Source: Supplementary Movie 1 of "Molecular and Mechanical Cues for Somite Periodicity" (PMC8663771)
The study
A review article, not a single experiment. It compares molecular and mechanical explanations for how the paraxial mesoderm, a tissue lying on each side of the body axis of vertebrate embryos, becomes divided into blocks called somites.

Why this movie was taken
It illustrates the normal process in a chicken embryo. The frames are labelled "Chick embryo, control"; what it was a control for is not stated, and no treatment or genotype is given. Single panel, greyscale, no fluorescent marker or colour code indicated; the imaging method is not stated. Dorsal view, anterior (head) to the left, posterior (tail) to the right. The printed clock runs from 0000 to 19:01, read here as hours:minutes (the unit is not printed), over 289 frames, so about 4 min per frame. Printed scale bar 1 mm.

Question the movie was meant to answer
How does the paraxial mesoderm change over time, where along the body axis and at what pace do somites appear, and how does the overall shape of the embryo change meanwhile?

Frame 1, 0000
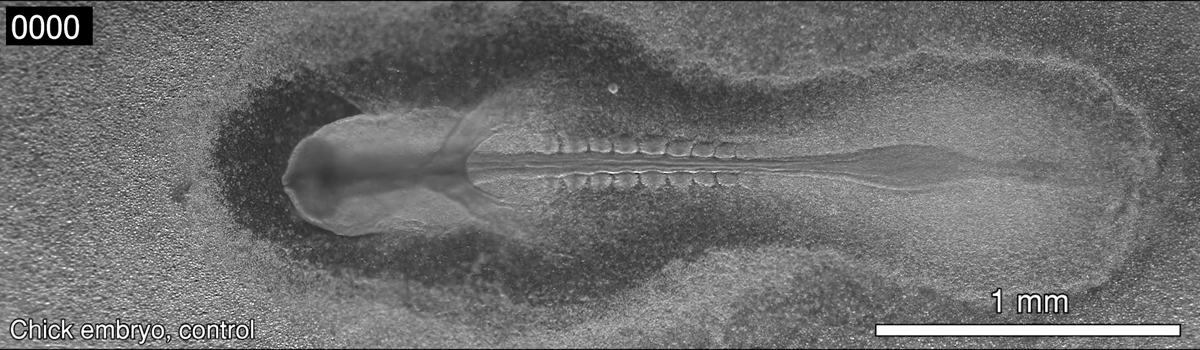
Paraxial mesoderm flanks the neural tube and notochord of this chick embryo and is cut into paired somites from head to tail. In chick, cells leaving the primitive streak and tail-end progenitor zone feed the presomitic mesoderm (PSM) from behind. Other work shows Notch, FGF and Wnt oscillations sweeping through the PSM, while posterior FGF/Wnt gradients keep its cells immature. As cells escape those signals they compact, epithelialise and separate from the PSM, about one pair every 90 minutes. What sets block size and timing, the clock or tissue mechanics, is the review's question; this unlabelled movie shows only the resulting shape changes.

The embryo already has about eight somite pairs, roughly stage HH9, in matched rows with clefts between blocks. Behind them the PSM is still unsegmented beside the midline, which widens into the still-open posterior neural plate, with the node and remaining streak probably just beyond. The head has lifted into a blunt fold, with a tip notch that is probably the closing anterior neuropore. The folds converging behind the head probably mark the anterior intestinal portal, where the foregut and heart are assembling. So segmentation is under way, with a long posterior supply of uncut tissue.

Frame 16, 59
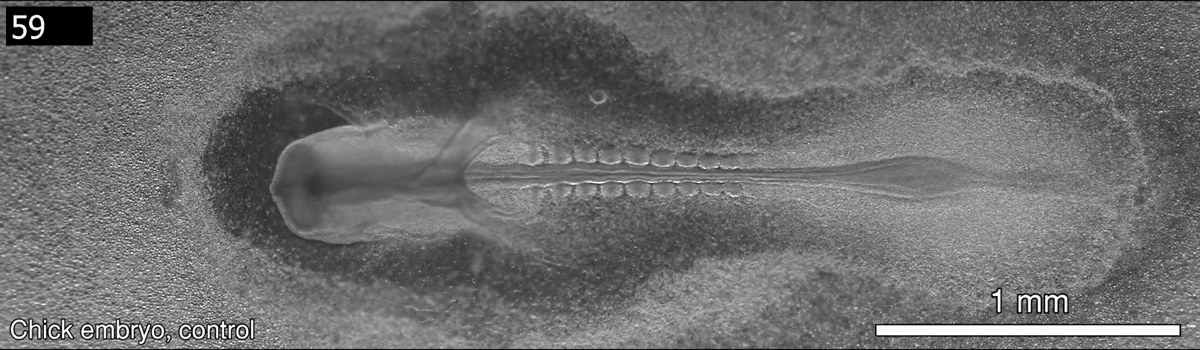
The paraxial mesoderm keeps segmenting at its posterior end. The existing somites slide headward by about half a somite length, while the segmented rows still reach about as far back. The extra length is consistent with roughly one more pair separating from the PSM over this hour, though the newest cleft is too faint to time. Cells at the PSM front are probably epithelialising there, while older blocks, already bounded, are carried along as the axis lengthens.

The head tip advances about 40 µm, but the arch of the presumed anterior intestinal portal barely moves, so the somites draw closer to it. Foregut and head are therefore lengthening relative to the portal, probably by continued ventral folding of endoderm and mesoderm, although head growth alone could contribute. Toward the tail, the neural folds draw together in front of the open plate, leaving a more spindle-shaped opening; neural tube closure is probably progressing tailward alongside segmentation.

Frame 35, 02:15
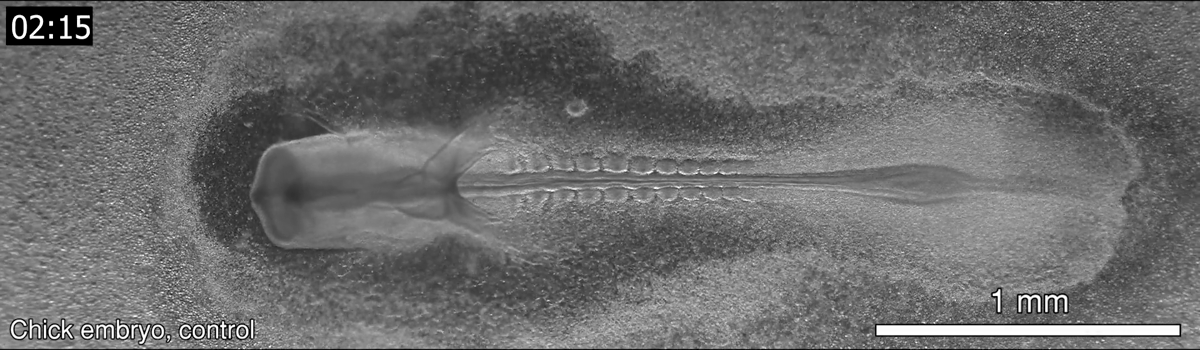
The PSM has probably released about one more pair of somites. Established blocks ride headward by nearly one somite length (about 70 µm), yet the rows still end at about the same place, so new blocks must be filling in behind. Over 76 minutes this fits the roughly 90-minute chick rhythm, although the faint last cleft prevents exact timing. The open neural plate hardly shifts while the somites move away from it, so the axis is lengthening between them. Posterior cell supply and tissue rearrangement could both contribute; this view cannot separate them.

The head tip advances steadily, about 65 µm, while the presumed intestinal portal follows by less than half that. Head and foregut therefore keep lengthening, and the front somites close in on the portal. The forebrain also changes shape: its rounded front becomes broader and squarer at the sides, probably as the optic vesicles begin to bulge outward, though head tilt could exaggerate this. The tip notch persists, so anterior neuropore closure cannot be confirmed.

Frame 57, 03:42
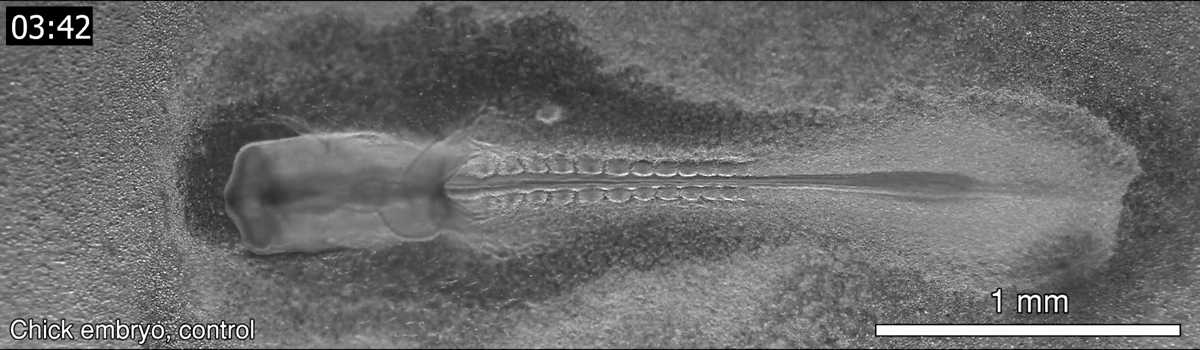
The PSM has probably given up about one more somite pair. The formed blocks ride headward by roughly one somite length (70–85 µm) while the rows still end at about the same level, and 87 minutes again fits the usual chick period. The open neural plate stays put but its spindle narrows clearly, so its folds are probably converging and closing as the axis lengthens in front of it.

The head tip advances about 85 µm and the presumed intestinal portal only about 40 µm, so head and foregut still outpace it. The forebrain's corners flare further, which strengthens the optic vesicle reading. Just ahead of the portal, a rounded bulge grows clearer on one side. This is probably the heart tube expanding and starting to bend. A control of the same stage, length and setting published by this group is described as a ventral view (PMC7109633); if this is that recording, the bulge lies on the embryo's right, the usual side for chick looping, rather than on the left as a dorsal view would imply.

The dark patch crossing the tail region passes over stationary tissue texture and is probably not migrating cells.

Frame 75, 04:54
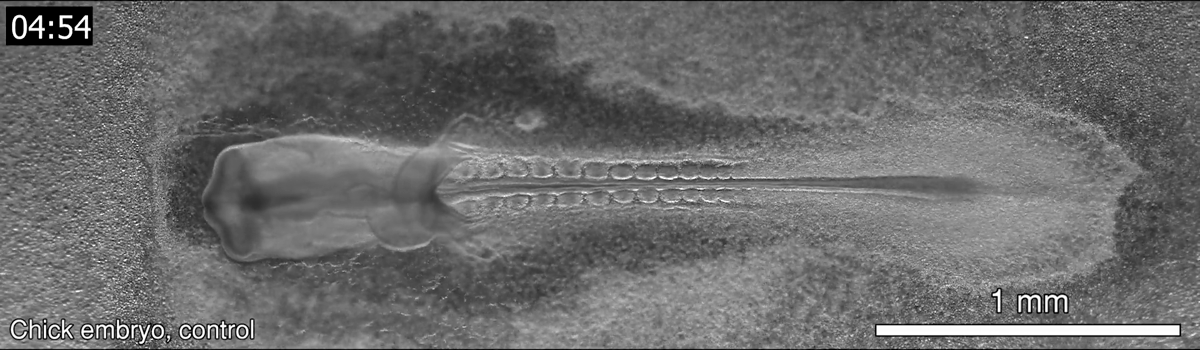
The paraxial mesoderm has probably added most of one more somite pair. Formed blocks ride headward by about 60 µm, just under a somite length, while the rows still end at nearly the same level. Over 72 minutes this fits the usual chick rhythm, though the newest cleft remains too faint to time.

A spot in the tissue beside the front somites moves headward by a similar amount, so the surrounding sheet is travelling too, not only the axial tissues. With the tail-end margin almost fixed, the embryo is extending forward; axial growth and pull from the surrounding sheet could both contribute. The head tip advances about 70 µm but the presumed intestinal portal only 20–30 µm, so the foregut keeps lengthening.

The open neural plate narrows again, most clearly at its front, as its folds probably converge and close tailward. The presumed heart bulge protrudes slightly further sideways, consistent with continued expansion or early bending. The tail's dark patch has faded, leaving the tissue margin intact, which supports its not being migrating cells.

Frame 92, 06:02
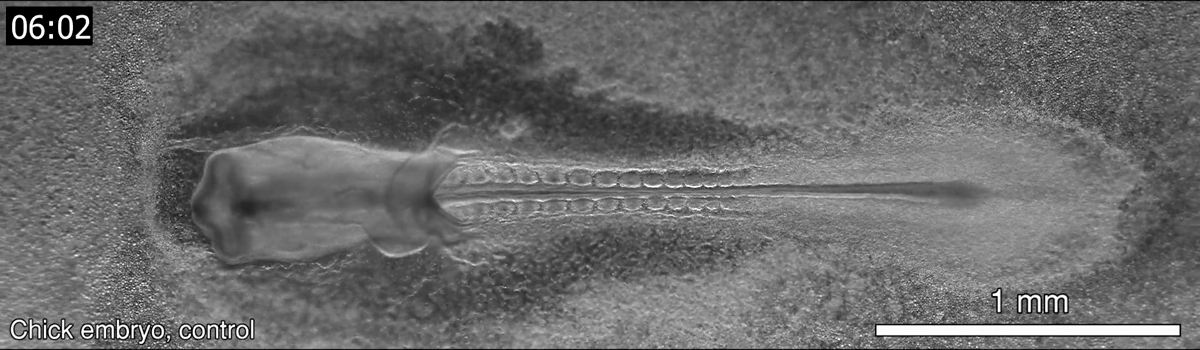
The PSM probably releases most of another somite pair. Established blocks ride headward by about 50 µm, roughly two-thirds of a somite length, while the rows still end at nearly the same level, so replacement continues from behind. Over 68 minutes this remains compatible with the chick rhythm, but the faint newest cleft gives no exact time. Already formed blocks keep separate outlines as they travel, as expected if their epithelial boundaries hold while the axis lengthens.

The head tip now advances only about 35 µm, roughly half the previous interval's distance and less than the somites. Head extension has probably slowed; early downward flexure could also shorten its apparent length in dorsal view, so I would not infer reduced growth. The presumed heart bulge protrudes about 20 µm further sideways and stands out more sharply from the head, strengthening the case for expansion or early looping. The posterior neural plate changes little beyond slight narrowing.

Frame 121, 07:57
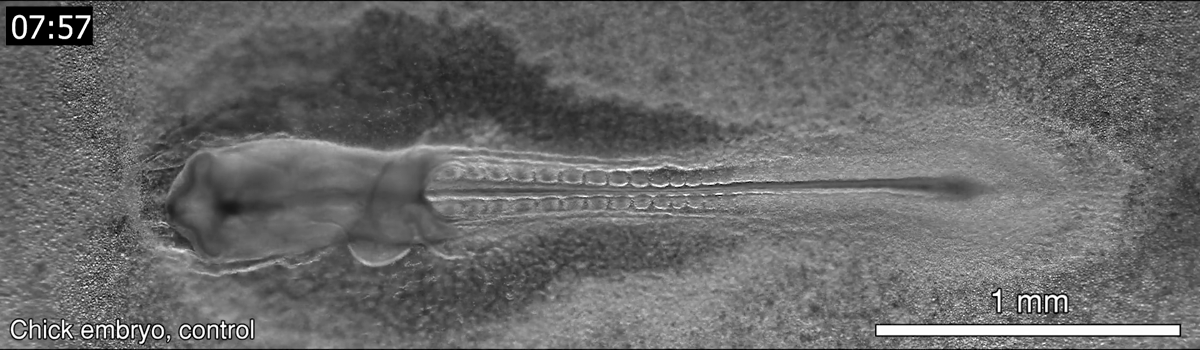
The PSM keeps supplying somites, probably one to two more pairs in 115 minutes. Formed blocks ride headward by about 100–110 µm, roughly one and a half somite lengths, while the rows still end near the same level. About fourteen pairs are now marked by notches along the neural tube, against eight at the start. The tail-end neural folds draw still closer, leaving a slim opening that ends at almost the same place, so closure probably advances as the axis lengthens ahead of it.

The presumed heart moves headward by about 65 µm and protrudes some 30 µm further sideways as a rounder lobe, consistent with continued expansion and looping. The forebrain's tip becomes more pointed ahead of its flared sides, probably reshaping as the optic vesicles separate from the midline, though tilt could contribute. The head tip advances about 70–85 µm over this longer interval, only 35–45 µm per hour against about 60 µm per hour before 04:54, so its forward extension stays slowed.

Sharper edges now flank the somite rows, perhaps early lateral body folds; a crease beside the head may be extraembryonic membrane.

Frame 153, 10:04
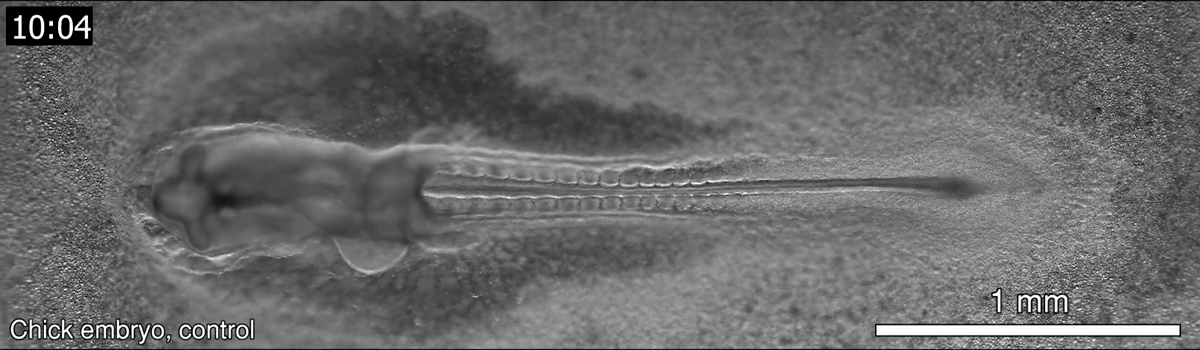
The forebrain is separating into a midline chamber with side outgrowths. The lateral bars narrow and straighten into distinct lobes without spreading wider, while the tip pushes about 40 µm ahead as a rounded knob. Optic vesicles constricting at their bases would give this cross shape. The dark midline spot behind them moves little, so the advance is mostly local forebrain extension, although downward flexure could also alter the outline.

The presumed heart lobe widens along the axis by about 40 µm and protrudes some 30 µm further, fitting continued expansion and looping. By about 09:15 its outline also switches between a rounded and a sloping shape from one frame to the next while neighbouring tissue keeps still. The heart is therefore probably beating, though frames four minutes apart cannot give a rate.

Formed somites still ride headward by 80–100 µm while the presumed portal hardly moves, so the front blocks are pressed toward it and lie slightly closer together. The rows end at a similar level and now count about fifteen or sixteen pairs, so the PSM has added one or two in 127 minutes. The flanking folds sharpen and extend tailward, strengthening the lateral body fold reading. Crinkled margins now flank the head on both sides, perhaps an early amniotic fold.

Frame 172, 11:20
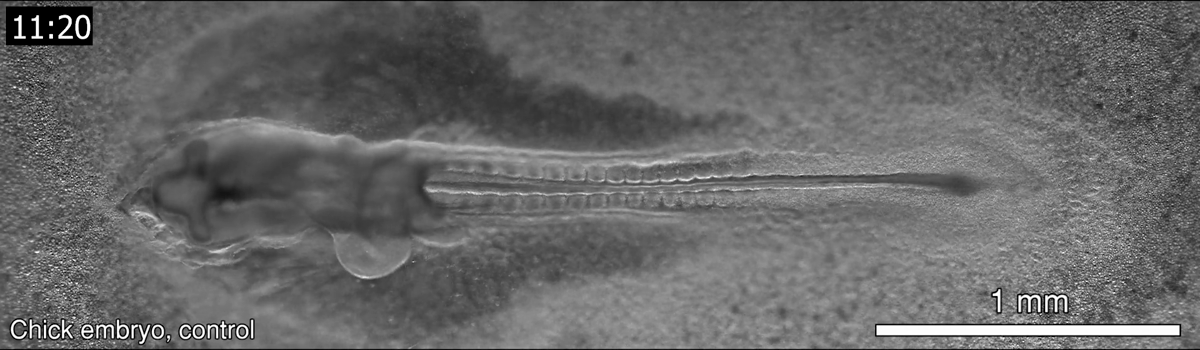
The heart tube probably continues to expand and loop while it beats. Its lobe alternates between a rounded and a sloping outline in successive frames, so the steep front angle seen now reflects contraction phase more than growth. At its fullest, the lobe protrudes about 20 µm further from the axis than before, which filling, growth of the wall or bending could produce.

The front of the embryo nearly stops travelling: the forebrain, the midline spot behind it and the presumed intestinal portal each shift by less than about 15 µm along the axis. The somites do not stop. They still ride headward by 30–40 µm, more slowly than before, and so close in on the stationary portal. Distinct blocks reach slightly further tailward and now count about seventeen pairs. The PSM has therefore released at least about one more pair in 76 minutes, and its front now moves back a little even in the field of view.

The crinkled margin ahead of the head draws out quickly into a point, mostly within half an hour, while the head barely advances. Tension in a membrane explains this better than head growth, which weakens the amniotic fold reading.

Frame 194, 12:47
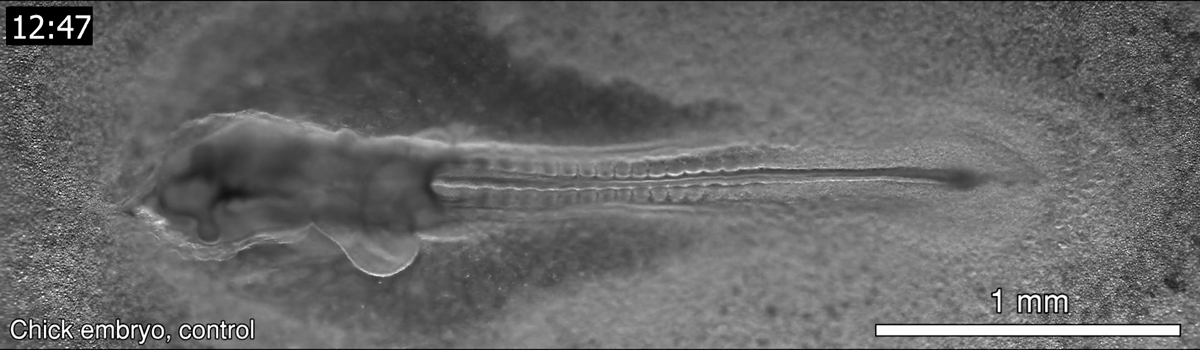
The foregut now lengthens at its rear. The presumed intestinal portal, which had moved headward or stalled, shifts about 20–25 µm tailward, while the somites behind it ride 15–35 µm headward. The portal therefore closes in on the foremost blocks from both directions. Ventral folds zipping together at its rim would do this, although tissue compression between head and trunk could contribute.

The heart lobe moves with the portal, its outermost point shifting some 35 µm tailward. The long front slope it shows now comes and goes between neighbouring frames, alternating with a rounded outline, so it is a contraction phase and not a lasting shape. Comparing fullest phases, the lobe reaches only about 10 µm further out while the trunk shifts some 15–20 µm the other way, so the heart is probably looping and being repositioned as much as enlarging. The forebrain tip stalls while its side lobes swing tailward and become less symmetrical, perhaps early cranial flexure or head turning.

The older somites keep travelling headward, more slowly, and the notched rows reach slightly further tailward. They now count about eighteen pairs, so the PSM has added about one pair in 87 minutes.

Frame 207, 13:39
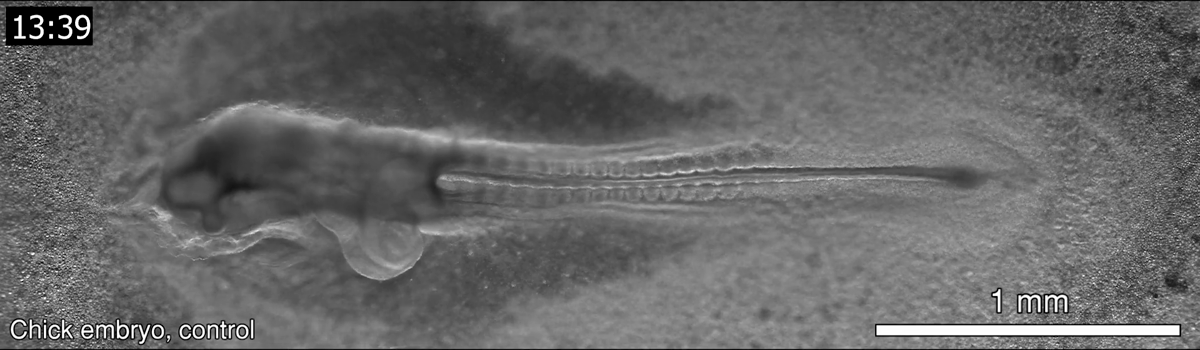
The heart keeps beating and is probably looping further and subdividing. The long front slope disappears as the lobe fills, but both outlines recur in nearby frames, so that change is mainly contraction phase. What persists is a slight waist separating a small front shoulder from a larger rear chamber. These may be the future outflow region and ventricle. A curved inner band also shows through the wall. In chick hearts at this stage, cardiac jelly separates myocardium from an inner endocardial tube, so the band may be that inner layer or an overlapping bend.

The lobe's apparent outward step of about 20 µm lies within its beat-to-beat excursion; its fullest extent hardly changes. The head swings steadily some 25–30 µm the other way, more than the trunk. Early head turning or bending is likely, though membrane tension could pull it.

The presumed portal creeps another 15–20 µm tailward, consistent with continued foregut closure, while the somites still drift headward by about 20 µm. The notch closing about the nineteenth pair sharpens, consistent with roughly one chick cycle since the last, although 52 minutes is too short to establish a period.

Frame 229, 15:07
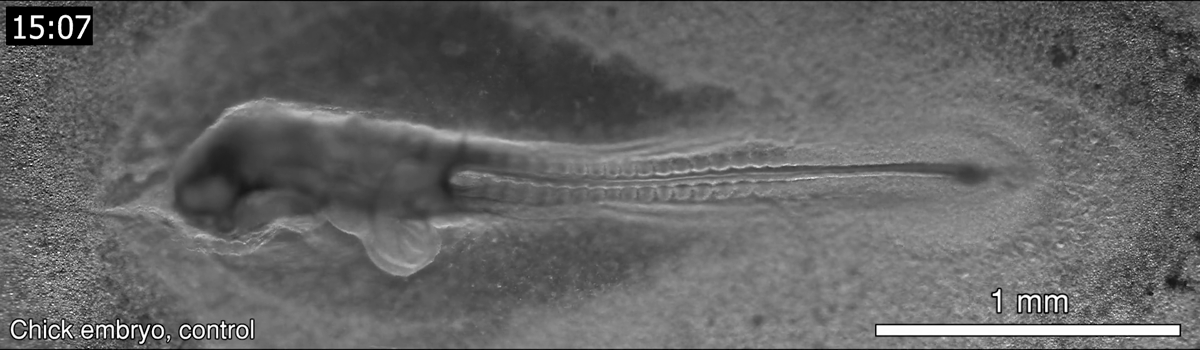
The heart continues to loop, with its largest bend moving tailward relative to its surroundings. The main lobe travels about 70 µm, while the portal and adjacent body wall move only 35–45 µm, so part of the movement probably belongs to the heart itself, allowing for contraction phase. The front shoulder lengthens while the main lobe narrows slightly without protruding further. This supports a lengthening outflow region and a descending ventricular bend. The single inner band gives way to several curved bands, probably overlapping inner-wall folds, though contraction phase could alter them.

The head tip also retreats about 55 µm, slightly more than the portal, and its profile becomes rounder and lopsided, as expected if it is flexing and turning. The pointed membrane stays ahead as the gap widens, so a forward pull cannot explain this retreat.

The somite rows reach roughly one block further tailward, about twenty pairs in all, so the PSM has added about one pair in 88 minutes. At the tail end, the dark tip of the midline moves about 25 µm tailward while the PSM on either side stays still or drifts slightly headward. The axis is therefore now also lengthening at its rear, probably as the node region regresses.

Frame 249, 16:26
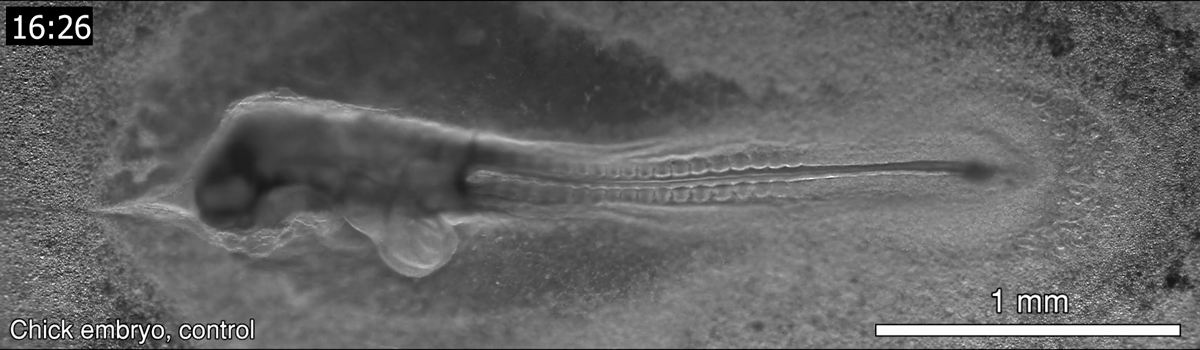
The head is flexing as the front of the embryo slides tailward, but the trunk does not follow as a whole. The portal retreats about 50 µm and the head tip 55–65 µm; the foremost somites slide back about 30 µm, whereas the middle and newest blocks and the PSM stay within about 10 µm. The front blocks are thus pressed together against a nearly stationary rear. Meanwhile the dark tip of the midline moves another 20–25 µm tailward past that still PSM, so the node region probably continues to regress and extend the axis.

The forebrain's front face steepens because its tip retreats more than its shoulder, while a pale oval compartment, perhaps an optic vesicle, closes in on the domed tissue behind it. Bending would bring these parts together; growth failure would not. The membrane ahead stays anchored, and the gap behind its point widens.

The main heart lobe travels about 40–60 µm, much like the portal, and stays rounded without protruding further. Its independent descent has therefore slowed, though contraction phase still blurs small shape changes.

The portal's retreat toward stationary somites is consistent with more foregut closure. With those blocks hardly moving, the notch closing about the twenty-first pair is now distinct and the next is faintly marked, so the PSM has released at least one more pair in 79 minutes.

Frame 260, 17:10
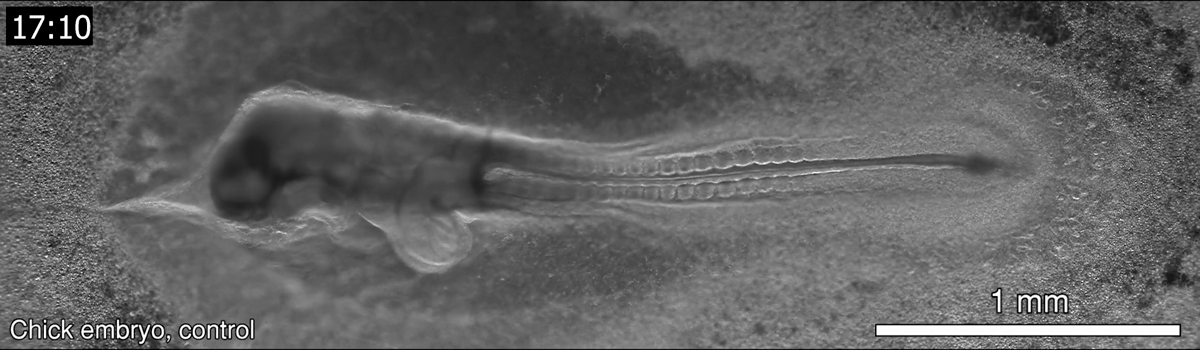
The front of the embryo is now drawn tailward almost as one piece. Over 44 minutes the head tip, the heart lobe and the presumed portal each retreat steadily by about 45–55 µm, while the tail end of the midline moves only about 10 µm. The distance from head tip to portal therefore barely changes, so this movement supports neither much further flexure nor independent descent of the heart. Foregut closure alone would move the portal without the head, so the shared retreat probably reflects traction or slackening of surrounding tissue. The anchored membrane ahead stretches rather than pulling the head forward.

Head and tail also shift about 20–25 µm to the same side while the axis near the portal stays in line, so the trunk probably bows slightly. Inside the forebrain, the dark patch and adjoining pale compartment become rounder, perhaps as the optic vesicle reshapes, though tilt could contribute.

The somites stay distinct but slide tailward too, and 44 minutes is about half a chick cycle, so I would count no new pair.

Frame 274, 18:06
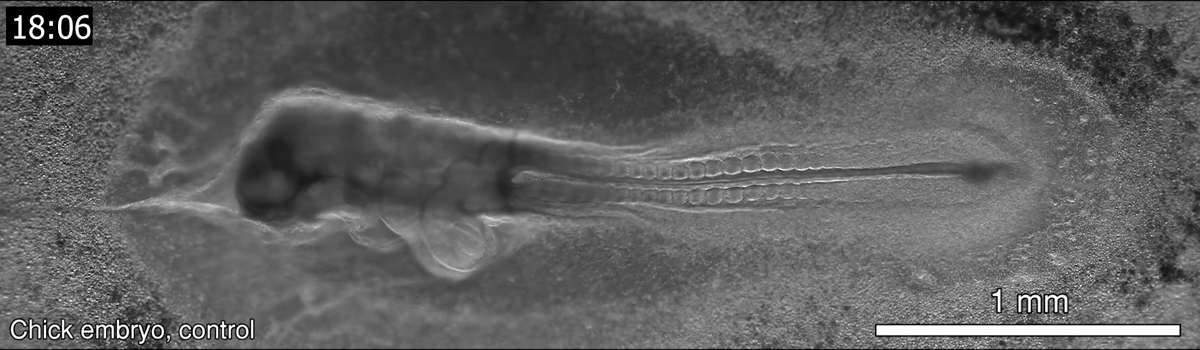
The head and foregut keep being drawn tailward as one piece, slightly faster than before. Over 56 minutes the head tip, heart lobe and presumed portal each retreat steadily by about 70–85 µm, while the tail end of the midline moves no more than about 10 µm. The somites take up the difference: blocks near the portal slide back about 80 µm, the newest only about 20 µm, so the row is squeezed along its length, whereas foregut closure alone would leave the head in place. Tissue traction, compression or bowing out of the focal plane could all contribute. The membrane's point, firmly anchored earlier, now gives by about 35–40 µm, and its sheet peels away from the forebrain's front face, so it still lags behind the head.

The heart's main lobe protrudes about 20 µm further, and a sharp inner contour now stands apart from its outer one. This is probably either the heart wall inside its surrounding pericardial layer or an inner layer within the heart. A small rounded bulge also appears just ahead of the heart, but its crinkled border runs into the membrane flanking the head, so it is more likely a fold of that membrane than part of the heart.

The PSM continues segmenting: the notch closing about the twenty-second pair sharpens, which is at most one new pair in 56 minutes.

